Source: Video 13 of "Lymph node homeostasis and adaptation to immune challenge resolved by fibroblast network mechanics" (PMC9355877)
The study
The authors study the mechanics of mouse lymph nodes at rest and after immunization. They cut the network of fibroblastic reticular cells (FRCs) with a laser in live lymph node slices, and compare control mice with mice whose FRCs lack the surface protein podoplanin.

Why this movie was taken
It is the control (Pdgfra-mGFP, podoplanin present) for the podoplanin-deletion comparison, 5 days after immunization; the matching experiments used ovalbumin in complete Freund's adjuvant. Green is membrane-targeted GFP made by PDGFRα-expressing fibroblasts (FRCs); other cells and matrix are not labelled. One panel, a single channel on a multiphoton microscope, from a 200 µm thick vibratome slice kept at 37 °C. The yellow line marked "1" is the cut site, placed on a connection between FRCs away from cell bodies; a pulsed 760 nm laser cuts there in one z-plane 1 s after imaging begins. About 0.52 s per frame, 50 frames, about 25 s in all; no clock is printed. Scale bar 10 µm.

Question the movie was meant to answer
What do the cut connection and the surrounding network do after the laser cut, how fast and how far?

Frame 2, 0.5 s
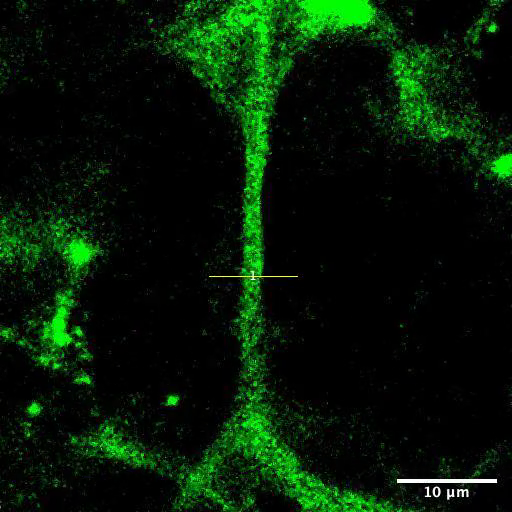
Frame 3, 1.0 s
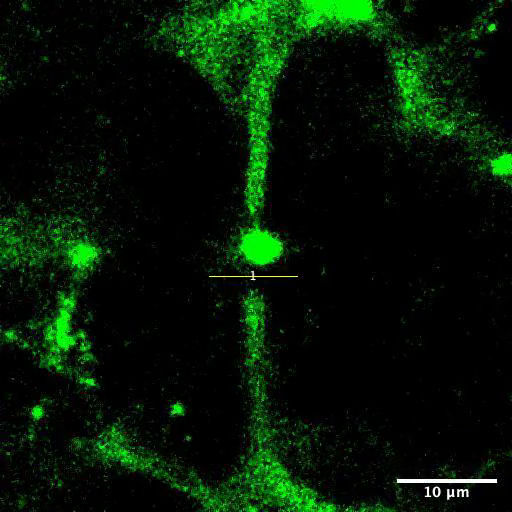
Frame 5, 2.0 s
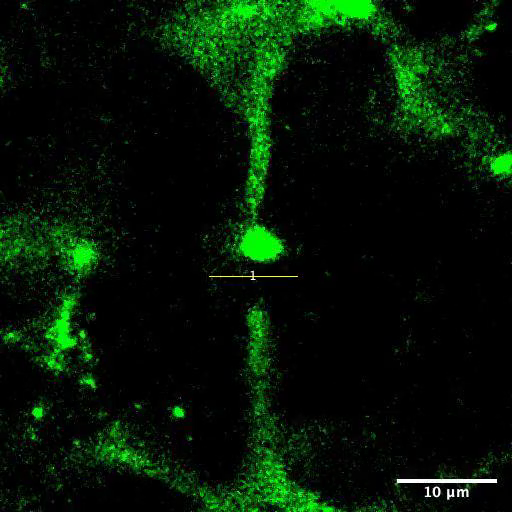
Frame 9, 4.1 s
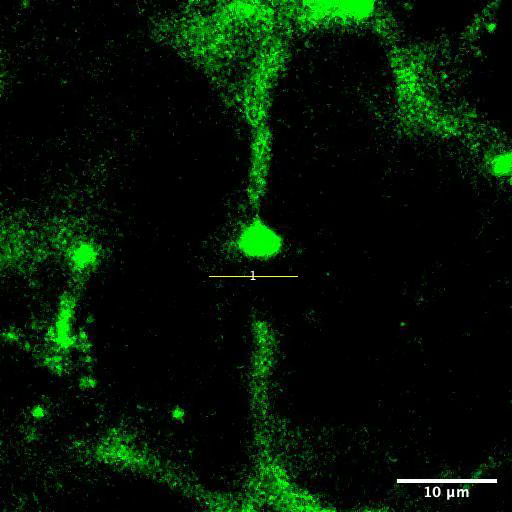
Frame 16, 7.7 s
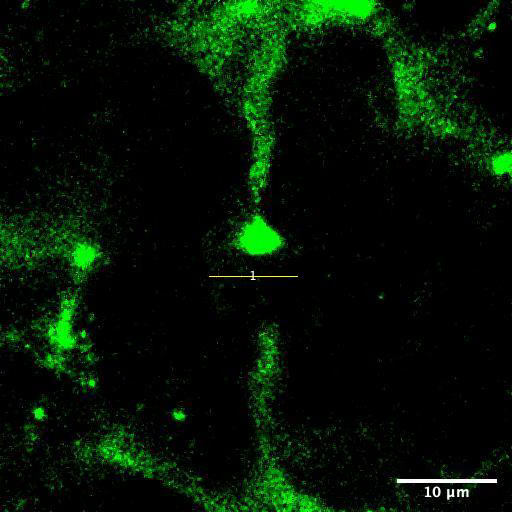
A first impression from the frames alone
Tissue beside the cut moves inward toward the strand axis while the cut ends move outward along it. Seen: between 0.5 and 1.0 s the bright spot and the puncta of the neighbouring cell shift roughly 0.3-0.5 µm toward the cut strand, with a smaller component toward the junction, and keep most of that shift to 25 s. The small isolated fragment nearer the junction also moves about 0.5 µm toward the strand, rising to about 0.8 µm, besides its larger axial motion. The bright spot at the opposite edge barely moves, so this is not simple rigid drift. Established: a contractile force dipole in a nearly incompressible medium draws material in along its axis and pushes it out at its equator. Inference: releasing the strand reverses that field, so packed lymphocytes and fluid would close in on the cut as its ends leave. The notes used neighbours only to exclude drift. If real, one FRC strand holds a two-dimensional strain field in the lymphocyte-filled tissue rather than just pulling on its nodes.

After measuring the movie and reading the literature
Tissue beside a cut strand shifts inward
When one strand of the lymph node fibroblast network is cut, labelled structures on one side jump about a third of a micrometre towards it; both sides close in on the strand in 3 of the 4 movies where this can be judged, and the cause is untested.

What could not be tested comes first: there is no off-strand pulse, lymphocytes are unlabelled, only one plane was filmed, and direct tracking of the lower junction failed. The cause is therefore inferred.

The observation is real. In the first post-cut frame, five of five tracked left-side structures moved toward the strand, four of them by 0.32-0.35 µm with 0.2-0.3 µm toward the lower junction. By 25 s the inward part had risen to about 0.5 µm, and the isolated fragment's to 0.9 µm. Before the cut they shifted 0.03 µm or less sideways. The far-right spot moved 0.1 µm, also inward, so the sides converge by about 0.4 µm and drift alone cannot be the cause.

Both sides close in 3 of the 4 movies where this can be judged. The podoplanin-deleted movie closes by 0.21 µm and the homeostatic one by 0.16 µm, though the latter not yet at frame 3. The day 0 movie recoils but does not close. The day 5 movie has too few labelled structures on one side near the strand, and the day 3 movie barely recoils. A whole-field strain estimate is clearly negative only in the main movie. One cut per condition permits no comparison of conditions.

The incompressible-medium explanation is not supported. Its field should be strongest level with the cut; here inward motion is 0.23 µm there and 0.48 µm near the lower junction. An incompressible elastic fit does worse than a compressible one in four movies and about the same in two. Any elastic solid, or a taut loop being lengthened, also moves inward beside two separating points.

In this movie, the plainest reading is that the lower junction recoils obliquely and drags linked neighbours. The lower-left arm moves toward it, and a point-force fit assigns most of the left-side motion to its sideways pull. But axial forces plus a free translation give a similar left shift with somewhat larger error, and an oblique junction does not explain closing from both sides in two other movies. I put this reading at 65%, for this movie only.

The paper says the network recoils in all directions and that forces are buffered through it. Fig. 6i overlays this movie, with the left puncta visibly displaced. Figs 1, 2, 3 and 6 and Extended Data Fig. 3 plot scalar recoil only. A companion study reports local repositioning of the adjacent network. What remains new is the sign and size of a small sideways motion: a modest extension of known network recoil.

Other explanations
1. Nearly incompressible medium answering loss of a contractile dipole (first reader): about 10% as main cause. For: both sides converge in 3 of 4 judgeable movies; onset within one frame in V13 and V14; axial forces at nu 0.5 nearly reach the left shift. Against: inward motion beside two outward axial forces occurs in any ordinary elastic solid, so its sign does not test incompressibility (established elasticity). Across five fold assignments nu 0.5 has higher held-out error than nu 0.3 at frames 5-7: V13 0.197 v 0.173, V14 0.136 v 0.126, V1 0.129 v 0.126, V5 0.174 v 0.148, V3 0.101 v 0.090; V4 0.113 v 0.113, no real difference. So clear in 4 of 6, trivial in V1 and V4. V3 recoils without closing. The model is crude (point forces, one plane, 3 µm softening) and patches overlap.
2. Loop geometry: when two junctions part, taut loops beside the strand lengthen and narrow; needs no medium. Fits V13, V14, V1 and mesh-to-mesh variation; not separately tested. About 20% as main cause, and may supply the two-sided part.
3. Drift or scan jump: excluded for the convergence in V13, but a rigid shift of up to about 0.2 µm can trade with how motion is split between sides (Tx 0.15-0.21 µm, nu 0.3 or 0).
4. Focus or tilt change: less likely; spots keep correlation 0.94-0.99, but one plane cannot exclude it.
5. Laser shock or bubble without strand tension: expected to push outward and relax; untested without an off-strand pulse.

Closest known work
Nearest: PMC9355877 (source, opened by passages): same movies, network recoil in all directions, scalar only. PMC9355878 (opened by passages): in vivo laser cuts of the T-zone reticular network; recoil 'followed by a local repositioning of the adjacent network'; kymographs along the recoil axis. Left as new: only the sign and size of the sideways motion, and that it appears in some cuts and not others. PMC10366990 (opened by passages): vector PIV of recoil in fly embryos, same approach, other tissue. PMC10843330 (opened by passages): recoil in two cut orientations and fast/slow relaxation in fly wing; no lateral inflow in the passages read. Searches returned nothing closer.

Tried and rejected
First tracking run failed on a library argument and a dense-grid run gave no output; redone in checks. Template tracking of the lower junction (correlation 0.28-0.31) and lower-right arm (runaway shift along the arm) failed, and the saturated top patch gives integer zeros; none is used. Whole-field affine perpendicular strain (frames 5-7) is weaker than the near-strand measure: V13 -0.57±0.24%, V1 -0.17±0.09%, V14 -0.13±0.15%, V5 +0.06±0.06%, V3 +0.09±0.04% and V4 -0.08±0.04%; so only V13 is clearly negative by that test, and V13's pre-cut null is already -0.24±0.16%. Late frames in V1, V5 and V14 mix in drift of 0.1-1 µm and are not compared. Raw frame-1-v-2 scatter over all grid patches is 1.5-3.8 px because of weak patches; filtered medians are used. In V5 one side of the strand, 5 patches within 12 µm, moved +0.31 µm, the outward direction on that side is positive; too few to count but against closing. I first counted V5 as a negative; a check showed it cannot be judged.

